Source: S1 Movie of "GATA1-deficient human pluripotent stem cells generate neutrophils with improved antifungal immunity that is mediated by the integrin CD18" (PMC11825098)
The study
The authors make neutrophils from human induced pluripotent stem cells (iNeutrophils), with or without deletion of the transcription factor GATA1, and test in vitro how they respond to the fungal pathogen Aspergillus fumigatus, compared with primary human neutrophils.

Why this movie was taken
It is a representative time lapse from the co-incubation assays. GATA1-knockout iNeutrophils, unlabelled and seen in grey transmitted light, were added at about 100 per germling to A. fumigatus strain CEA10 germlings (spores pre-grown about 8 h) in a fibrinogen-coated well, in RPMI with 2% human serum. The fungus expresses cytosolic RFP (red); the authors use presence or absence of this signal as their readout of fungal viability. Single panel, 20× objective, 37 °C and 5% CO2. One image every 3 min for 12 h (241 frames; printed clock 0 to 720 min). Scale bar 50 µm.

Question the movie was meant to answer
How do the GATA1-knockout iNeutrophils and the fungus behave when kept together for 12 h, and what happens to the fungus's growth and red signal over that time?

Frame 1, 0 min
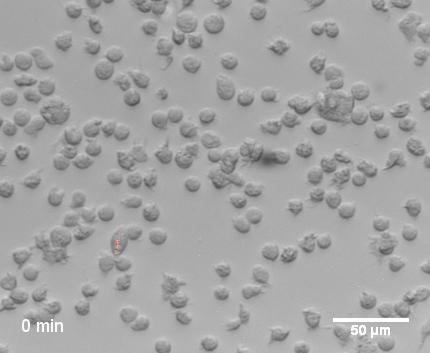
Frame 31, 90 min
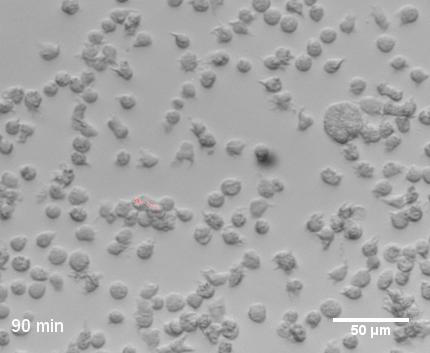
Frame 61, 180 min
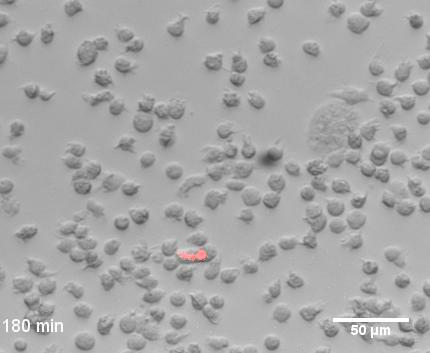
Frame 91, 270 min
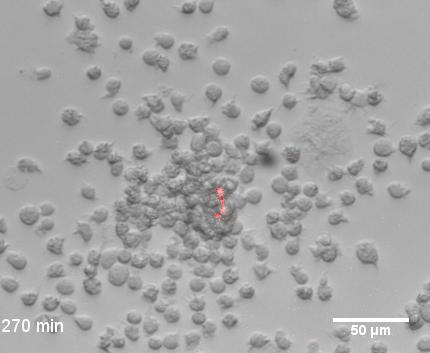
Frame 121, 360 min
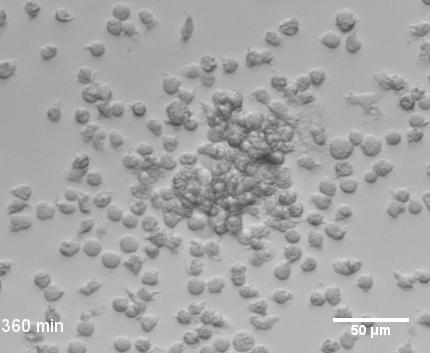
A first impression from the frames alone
The germling accumulates RFP while barely elongating: growth arrest seems uncoupled from protein synthesis. Frames: from about 81 to 255 min the rod goes from thin and patchy to thick, continuous and several-fold brighter, yet its visible length stays about 17-24 µm and no branch emerges. Knowledge: an 8 h germling at 37 °C would normally extend by polar growth over such hours. Inference: contact with neutrophils may stop tip extension (for example by nutrient or metal withholding, or phagosomal confinement) without stopping translation, leaving a contained but metabolically active state before killing. Alternatives are RFP maturing after earlier synthesis, better focus, fewer overlying cells, or tilt hiding length.

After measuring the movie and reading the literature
Short fungus brightens before neutrophils extinguish it
In one movie of one germling, a young mould filament among lab-grown neutrophils stayed short and unbranched for about four hours while its displayed red signal rose about fivefold, but the movie's dim red has been cut off, so the true rise, and whether it means new protein, cannot be told.

What cannot be tested comes first. This is one germling in one movie, without raw RFP, z-stack, fungus-alone time lapse or translation block. Whether neutrophil contact stops extension but not protein synthesis is therefore untested.

A. fumigatus germlings normally extend at the tip and branch within hours, as the paper's fungus-alone panel shows at 4 h (Fig 1A). The single germling here stays a short, unbranched rod, and is then buried by GATA1-knockout iNeutrophils.

Displayed red is nearly flat for about 100 min, then rises about fivefold to around 240 min and is lost by about 300 min. Covering cells increase during the rise, so unmasking is not the cause. But the fold is not a measure of RFP. Red is exactly zero in the off-rod regions tested, so dim signal is probably cut off, and about 12% of red pixels saturate late. In a simple model with a hidden offset, a true rise of 1.5-2.2 times would look the same; without an offset it is about fourfold. The offset is unknown. Signal also nearly doubles and returns within three frames at frame 36, and position predicts brightness in two of four intervals tested. Fig 5A shows this same field with a fuller germling at time zero, which fits clipping.

Length rises from about 17 to 26 um at a fixed threshold. Yet dimming the later rods without shortening them gives 18-21 um, against 18.0 um observed early. So brightening alone could produce most of the apparent growth, and real elongation lies between about none and 1.5 times.

Time predicts brightness after position, length and local grey are allowed for (autocorrelation ignored). I favour a live, restrained germling with a modest real RFP gain magnified by display (about 55%). Optics alone remain possible (about 27%). The medium change from GMM to RPMI at time zero is another untested cause. The only other GATA1-KO germling shown over time, in Fig 7A, does not obviously brighten by 2 h (by eye).

The growth half is in the paper: living fungi barely enlarge with GATA1-KO cells (Figs 1F, 5C). Neutrophil slowing of A. fumigatus tips is known (PMC5261818). Candida held from filamenting by neutrophils raises stress-gene reporters, though its constitutive reporter did not rise significantly (PMC3528649). What is left as new is one germling's brightening, of unknown true size and cause.

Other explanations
(a) Optics and display only (focus, tilt, uneven illumination, clipping), no net new RFP: about 27%. For: transient near-doubling at f36; position effects above; no position-matched pair 20+ frames apart within 8 px as the rod travels; brightest frames near f80-82 include a shortened, broad projection. Against: climb within f50-60. 'Fewer overlying cells' is contradicted: cells accumulate while red rises.
(b) Strong uncoupling, extension stopped by neutrophils while translation continues near normal (first reader): about 13%. For: the length data allow near-zero growth; fungus-alone germlings are long and branched at 4 h (Fig 1A). Against: fold unknown; maturation or the medium change could give the same curve; lengthening at peak-relative threshold is positive in every interval fitted. Metal withholding and phagosomal confinement are untested; a spindle-shaped cell seems to wrap the rod in f2-26, by eye.
(c) Maturation only, of RFP made earlier: about 5%; does not readily predict a flat first 100 min.

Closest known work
Nearest opened: PMC11825098 (source): same restricted growth of RFP-positive germlings; left as new is only the brightness rise in 1 germling, of unknown true size. PMC5261818 (passages opened): neutrophils slow A. fumigatus tips, iron chelators including lactoferrin slow tip growth, killing scored by loss of cytoplasmic GFP; there hyphae branch, and no brightening appears in the passages read. PMC3528649 (passages opened): C. albicans with neutrophils for 1 h, filamentation repressed, stress-gene GFP reporters rise in phagocytosed cells, while ACT1p-GFP is high with no significant increase; closest precedent for continued expression, but its constitutive reporter does not show the rise claimed here. PMC3708856 (passages opened): host iron sequestration restricts Aspergillus growth; RFP used as mass. PMC5508861 (passages opened): killed dsRed conidia stop making dsRed and fade. PMC10863406 (passages opened): macrophages inhibit extracellular hyphal growth. PMC7184738 (abstract only): neutrophil swarms delay Candida growth.

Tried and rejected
Red noise: rejected, the trend spans 50 frames. Fewer covering cells: rejected. Transmitted-lamp change: median grey 169-172 in f1-60; the fluorescence lamp could not be checked. Position-matched pairs: none exist, so uneven illumination is not excluded. Offset: only a sensitivity range. The 61 min doubling is not taken as a synthesis rate. My first reading, that the rod clearly grew, was withdrawn because dimming alone reproduces most of the length change. Faint red returns at f155-167 and f182; not traced, so loss of RFP as killing was not verified here.

